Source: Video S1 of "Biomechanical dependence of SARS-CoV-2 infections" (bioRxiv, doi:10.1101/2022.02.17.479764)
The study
The authors expose human cells to lentiviruses pseudotyped with SARS-CoV-2 Spike (wild type or D614G) and ask whether the stiffness and fiber density of the culture surface affect infection of Calu-3 lung epithelial cells. Human embryonic kidney HEK 293T cells, with or without engineered ACE-2 receptor, serve as controls.

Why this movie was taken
It is one of four quality-control movies (S1-S4) of the pseudovirus preparations. It has no caption, so the exact cells and virus are unsure: probably HEK 293T or ACE-2 HEK 293T, with Spike pseudovirus or the VSV-G positive control. Single panel: grey is transmitted light; green is the fluorescence channel, where the virus-encoded reporter ZsGreen would be read. Probably taken on an IncuCyte ZOOM with a 10x objective. The printed clock runs from day 0, 0:00 to day 2, 22:24, in 37 frames (about 2 h apart if evenly spaced). Field 1.70 x 1.27 mm; scale bar 300 µm.

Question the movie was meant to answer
Do the cells express the reporter under this condition, and if so when, where and in how many cells?

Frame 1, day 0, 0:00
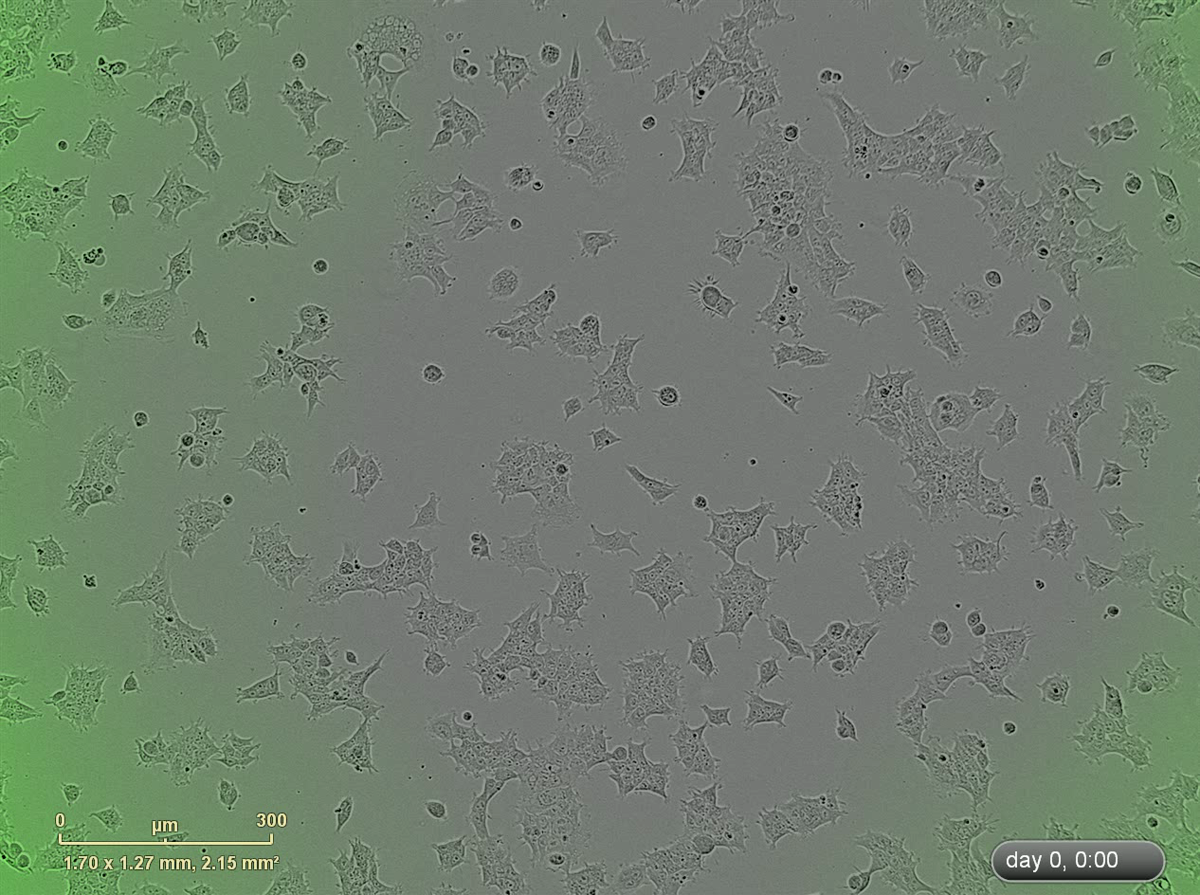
These are adherent human cells, probably HEK 293T with or without added ACE-2, about to show whether a pseudotyped lentivirus can deliver its ZsGreen gene. In this system, Spike on the particle binds ACE-2 and is cut by host proteases, either at the cell surface or in endosomes, so that viral and cell membranes fuse. VSV-G, the positive control, instead uses LDL-receptor family proteins and endosomal acid. The core then releases RNA that is reverse transcribed and usually integrated, and the cell must transcribe and translate ZsGreen and let it mature. Reporter signal therefore marks completed entry plus expression, typically many hours after exposure. Such vectors normally cannot replicate, so a positive cell should pass the gene to its daughters rather than infect neighbours.

At clock zero the cells are attached and subconfluent, with ample open surface for growth. Most are flattened into small islands with short, spiky protrusions, as is typical of HEK 293T, alongside single cells. Scattered round cells could be dividing, still spreading or dying; one frame cannot separate these. No cell stands out with ZsGreen: the fluorescence is a smooth haze toward the field edges that ignores cell outlines, so it is background. The frame does not show when virus was added.

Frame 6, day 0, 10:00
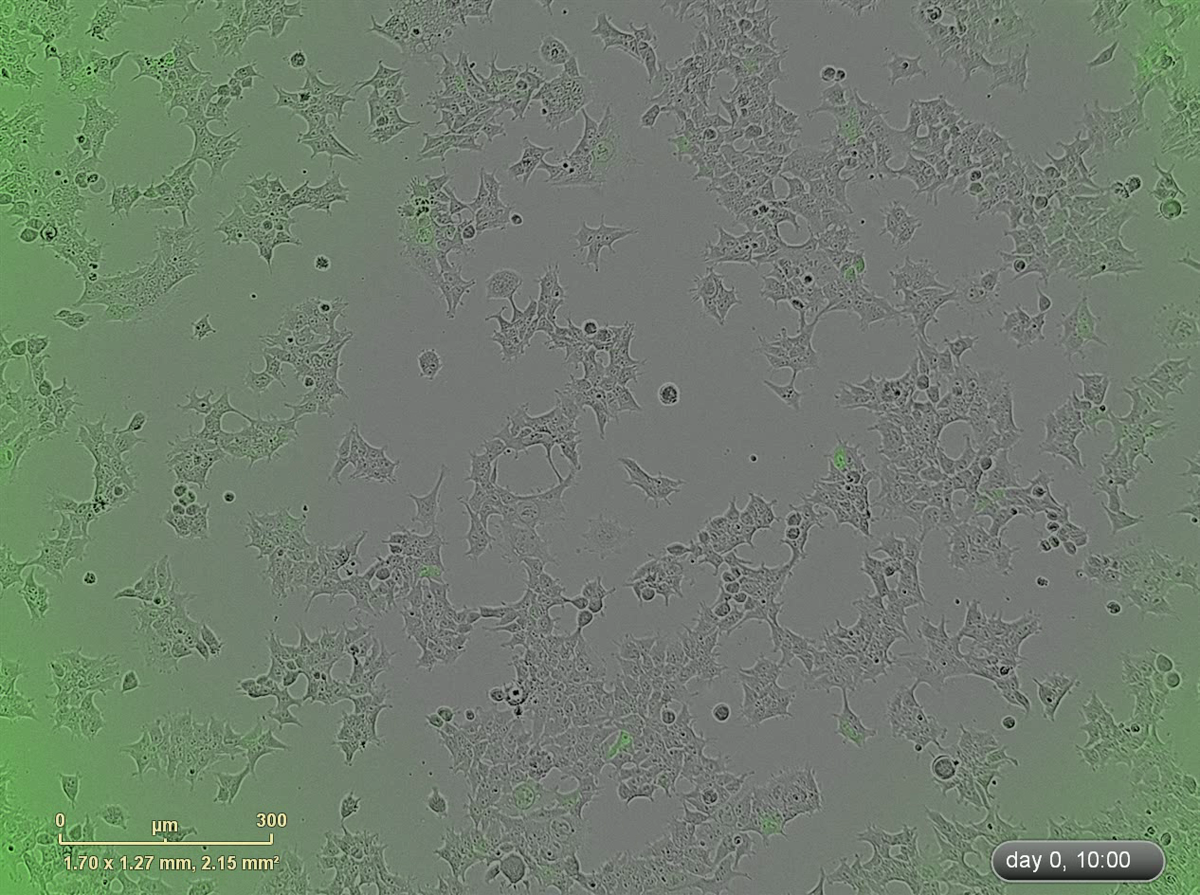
A small minority of cells now make ZsGreen, so gene delivery has worked in at least some of them. A large, rounded cell in one island stands out at about 8 h and is blebbing violently by 10 h, which could be mitotic exit or dying. By 10 h about twenty faint cells are scattered through separate islands, mostly beside dark neighbours. The signal follows whole cell bodies, unlike the background haze. This scatter fits independent entry events, and the dimness fits reporter protein just starting to accumulate.

Eight hours is early for entry, reverse transcription and expression if virus was added at clock zero. Exposure may have begun earlier, or unintegrated viral DNA or carried-over plasmid may contribute. Reporter protein carried in by particles would probably have shown sooner. The signal alone does not tell Spike from VSV-G entry.

Meanwhile the cells spread, move together and probably divide, joining islands into a looser network. There is no widespread detachment, so exposure has not visibly stopped growth.

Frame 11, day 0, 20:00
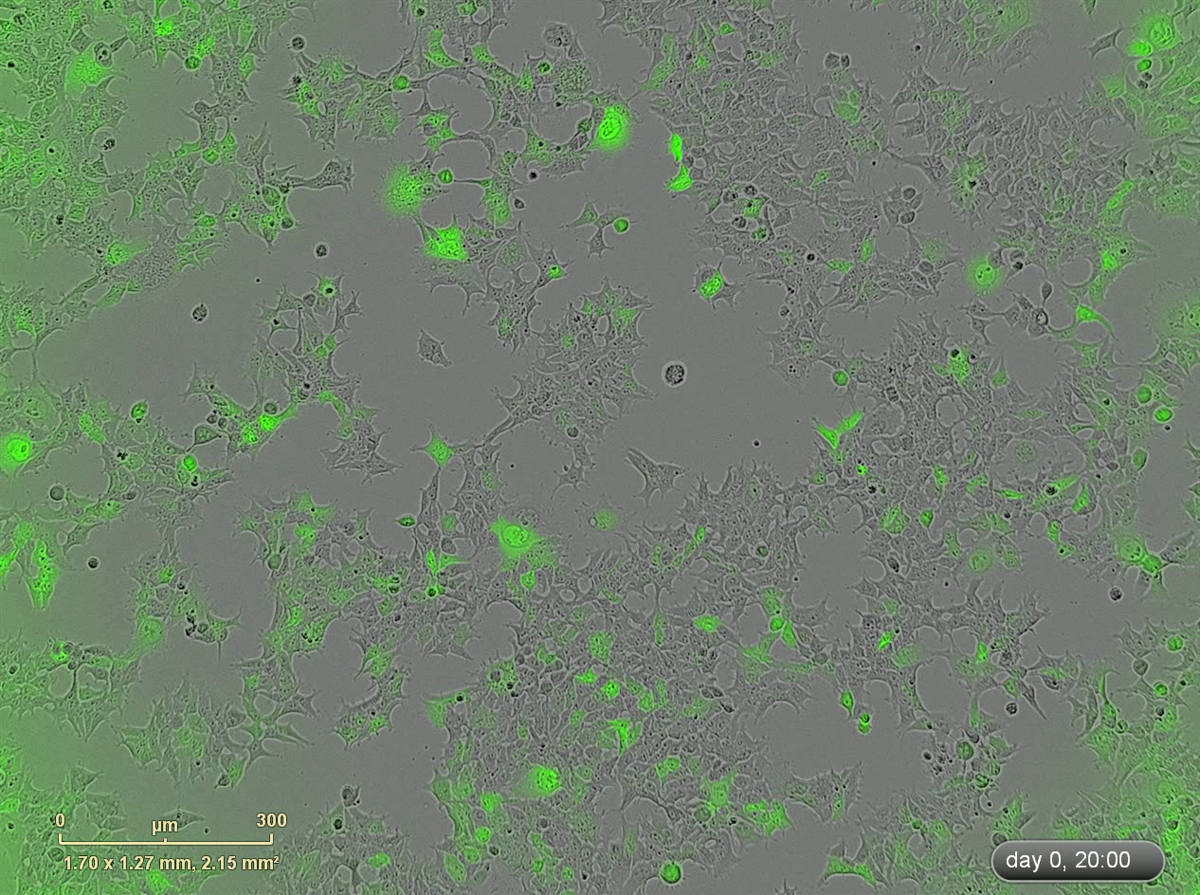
Many more cells now express ZsGreen, and early positives keep getting brighter, as expected when delivered genomes are transcribed and a stable reporter accumulates. The twenty or so faint cells at 10 h have become roughly two hundred positive cells or small groups by 20 h, with the steepest rise after about 14-16 h. Positive cells appear across separate islands, too many and too dispersed to come from division alone in 10 h. Most are probably independent entries crossing the detection threshold at different times, without needing viral spread.

Expression is very uneven: some cells are intense while touching neighbours remain dark, perhaps reflecting particle number, integration site or timing. Several of the brightest are unusually broad. One is the cell that blebbed at 10 h: it respreads by 12 h as one wide, faint cell and then brightens, so the blebbing was not death and may have ended a mitosis without separation. Broad cells may have caught more particles, or be fused or polyploid.

The population keeps growing, and islands thicken and merge. The ring-shaped island breaks open on its lower side, so its centre joins the open surface instead of filling in. Bright cells mostly stay attached, so expression is not obviously toxic yet.

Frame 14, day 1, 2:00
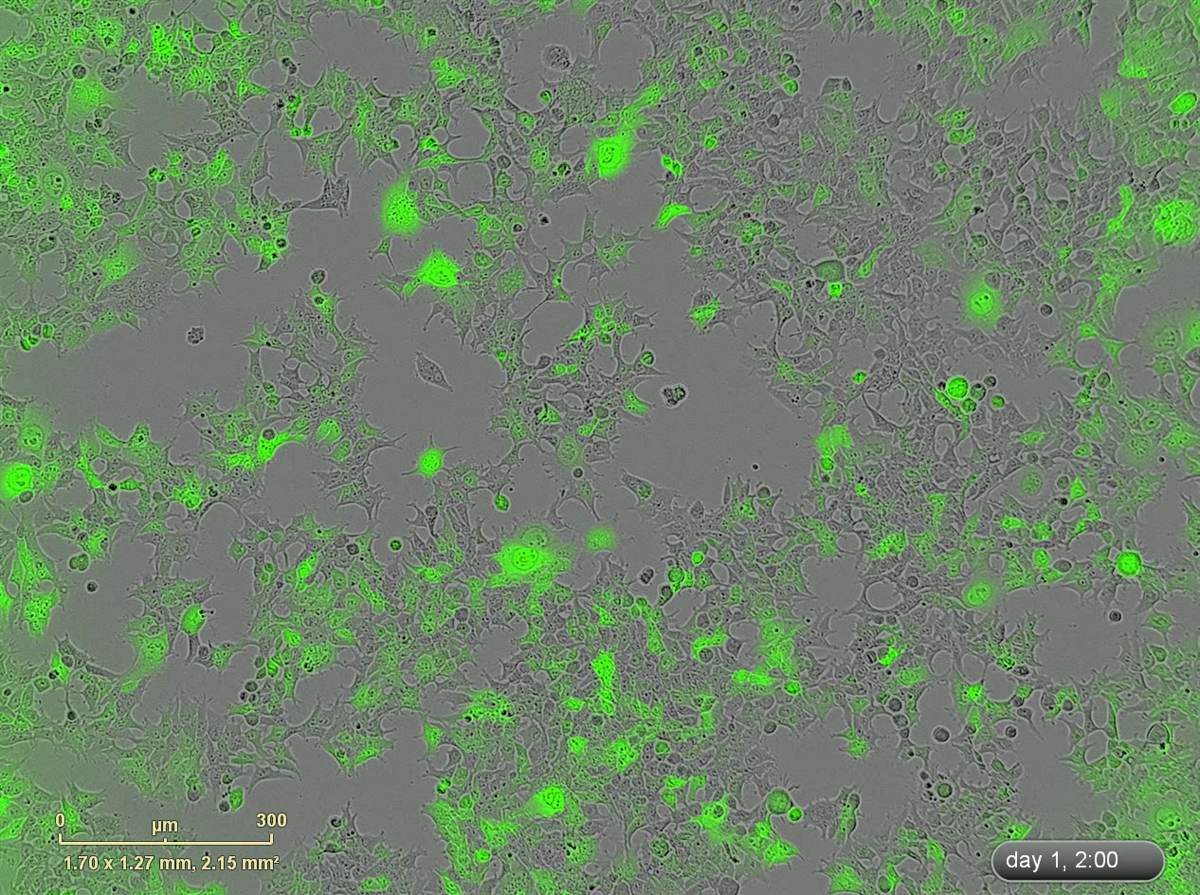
The culture is moving from scattered positives to widespread reporter expression, as more cells cross the detection threshold and early ones keep accumulating ZsGreen. By 26 h most islands contain positive cells, including the central island that was nearly dark at 20 h. Typical HEK division could add only about a quarter more cells in 6 h, so new positives are probably mostly delayed expression from earlier entries. The edge haze over empty surface weakens meanwhile, so background does not explain the gain.

A star-shaped cell brightens steadily while standing nearly alone, which fits synthesis inside the cell rather than transfer from neighbours. An isolated spindle-shaped cell stays dark, either uninfected or below detection.

The broad, intense cells remain attached, and the islands still extend into open space. One dark round cell becomes lobed, probably dying, but it lacks visible ZsGreen, so its fate gives no evidence of reporter toxicity.

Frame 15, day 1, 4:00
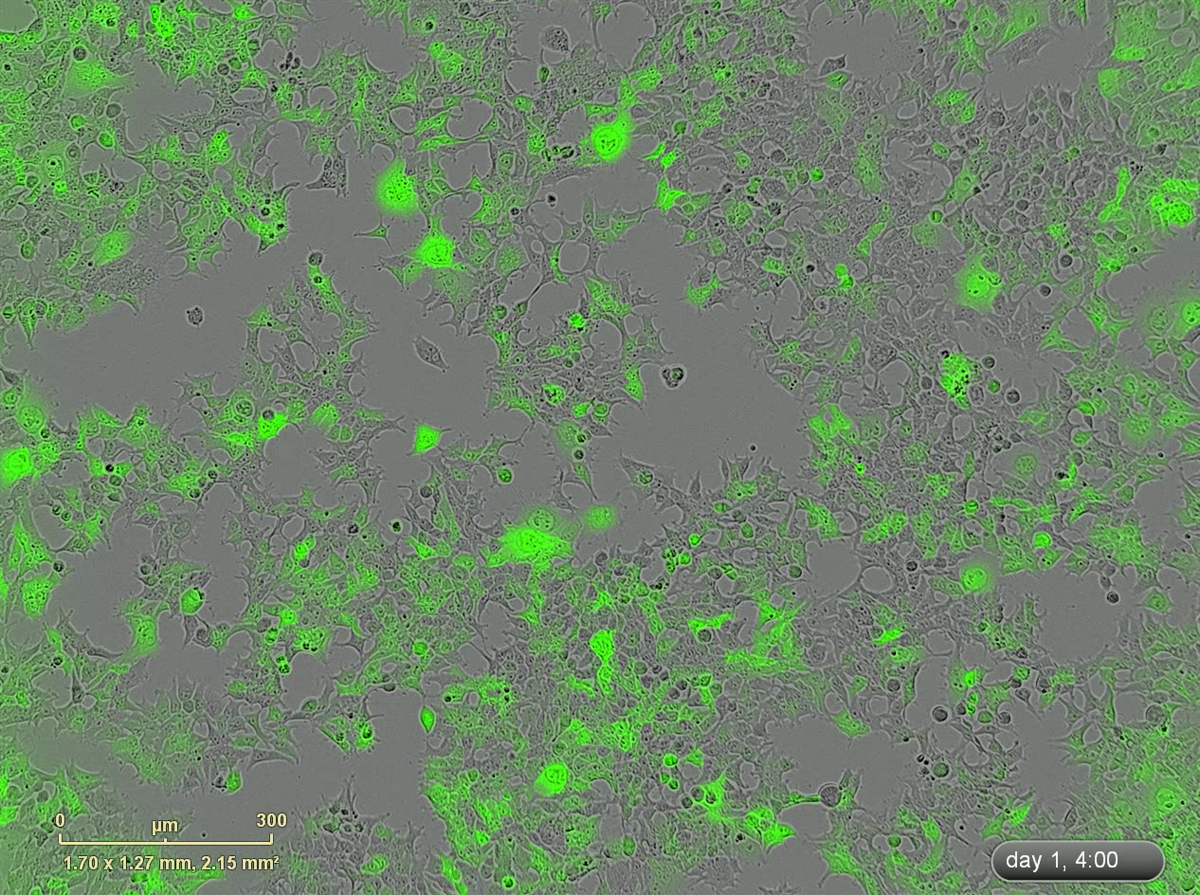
Positive cells keep making ZsGreen over these 2 h: signal across the central field rises by about a sixth and the positive area grows somewhat. The dim cells of the central islands show more signal, while the broad, intense cells stay attached and about as bright, perhaps already near the display limit. This fits continued accumulation from earlier gene delivery rather than a new wave of entry. The isolated spindle-shaped cell is still dark.

The star-shaped positive cell pulls in its thin protrusions and becomes compact and angular without losing signal, so its cytoskeleton is still remodelling.

A small round positive cell beside the lower island shrinks, darkens and loses much of its fluorescence, perhaps condensing and leaking protein as it dies. A bright cell that was spread at 24 h and round at 26 h, among other rounded cells, is now irregular and speckled; that order fits the blebbing or respreading that follows mitosis at least as well as dying. Because dark cells also look lobed, these few cases do not show that infection or ZsGreen is toxic.

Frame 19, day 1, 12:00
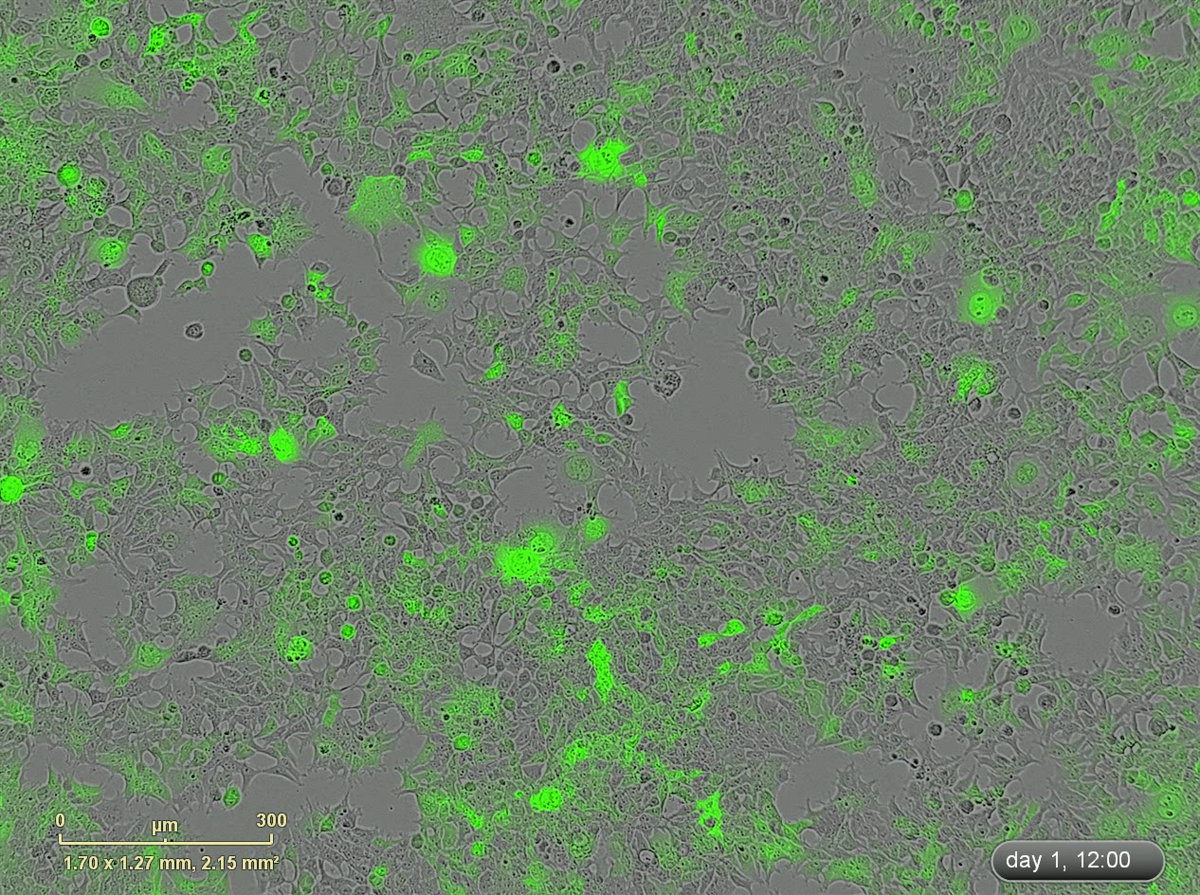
The population keeps dividing and closing its gaps, but ZsGreen has stopped building up: many moderately positive cells dim between 28 and 32 h, then hold or recover slightly by 36 h, while several broad cells stay intense. Growth may be diluting the reporter among daughters faster than it is made, and expression from unintegrated DNA could be fading. The edge haze fades away by about 32 h, but cells in the centre dim too, where open surface never had haze, so lost haze is not the whole cause. A second heavily positive culture of the study dips on the same clock, which suggests a shared biological or display cause.

The formerly star-shaped cell now looks to have been entering mitosis when it compacted: it is round at 30-32 h, then respreads dimmer by 34 h, though two daughters cannot be resolved. A broad, intense cell rounds up by 32 h, blebs violently at 34 h, then flattens into one wide, dimmer sheet by 36 h. It is the cell that rounded at 8 h and blebbed at 10 h, so the two episodes lie about one cell cycle apart. This suggests repeated mitotic exit with failed cytokinesis rather than death; flattening spreads its reporter over a larger area.

The speckled positive cell noted at 28 h has respread too, which weakens the case for dying. The isolated spindle-shaped cell stays dark.

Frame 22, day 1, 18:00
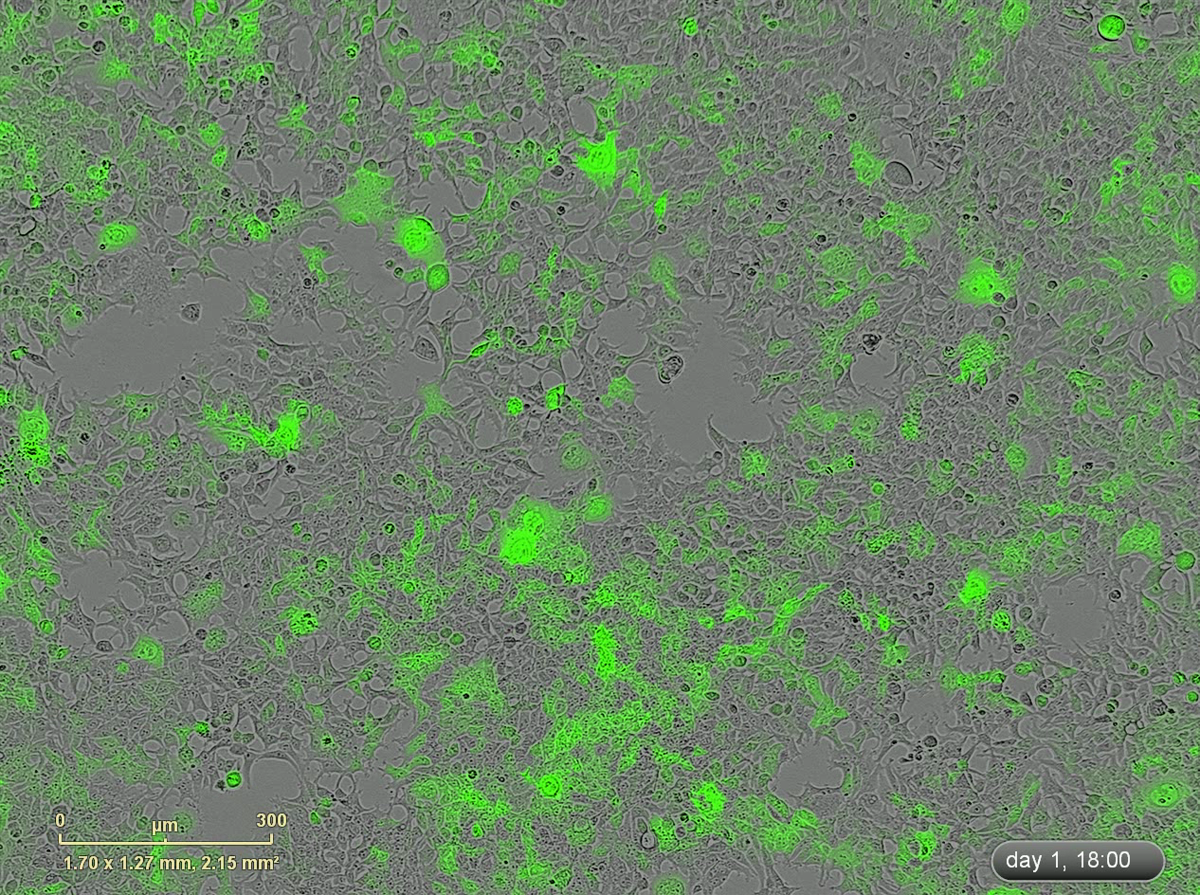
ZsGreen signal is rising again across the culture. The decline noted earlier does not continue: from 36 to 42 h the central field gains about a quarter, most clearly in the crowded sheet below centre, where moderate cells brighten and form broad positive patches. Dilution by division cannot produce a rebound, so expression probably persists, perhaps from integrated genomes in some cells. Packing also makes cells thicker, which could raise the signal without more reporter per cell. The second heavily positive culture rises over the same hours, so a cause common to both is likely. The patches could be positive daughters staying together, although late expression would look similar.

The wide sheet that blebbed earlier stays flat and positive through 42 h, so it survived. Below its intense neighbour, a dim, flat positive cell becomes round and compact by 42 h, perhaps entering mitosis; rounding concentrates its reporter. Cells keep narrowing the gaps, but dark cells remain throughout, including the spindle-shaped one, which neighbours are now reaching. Gene delivery or detectable expression is therefore still incomplete.

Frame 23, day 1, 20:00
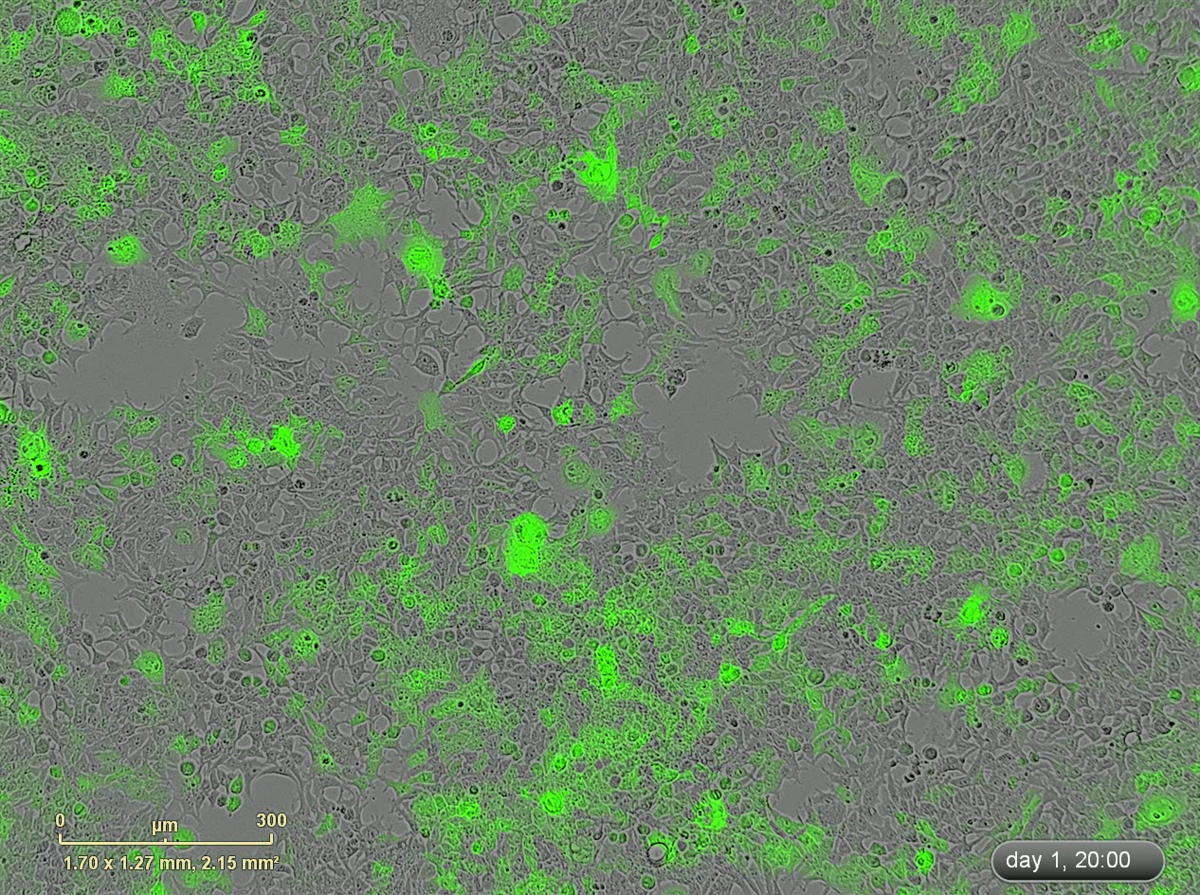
The infected population keeps its ZsGreen, and on average the signal still creeps up. Moderate and weak cells fill in more of the crowded sheet at 44 h, while the brighter cells look slightly softer, so the patches stay in place with less contrast. At a typical HEK division rate, 2 h of growth would dilute a stable protein by less than a tenth, so thickness, focus or display changes may explain the lost contrast. The rise alone does not prove integration.

Below the intense upper-left cell, the positive cell that was round at 42 h is now irregular and blebbing, still bright and attached. This repeats the sequence of the broad cell at 32-34 h and again fits mitotic exit, though early death is possible. Below the central gap, the broad positive cell touching the most intense one draws in its thin skirt and becomes compact and bright, probably by concentrating its reporter.

The sheet is packing more tightly. Within the linked group of elongated positive cells, one stays stretched out while nearby bright cells are now compact, perhaps entering mitosis or retracting as neighbours crowd them. Cells narrow the left-hand gap but barely change the central one. The spindle-shaped cell remains dark, and there is no widespread detachment to suggest that infection is killing the culture.

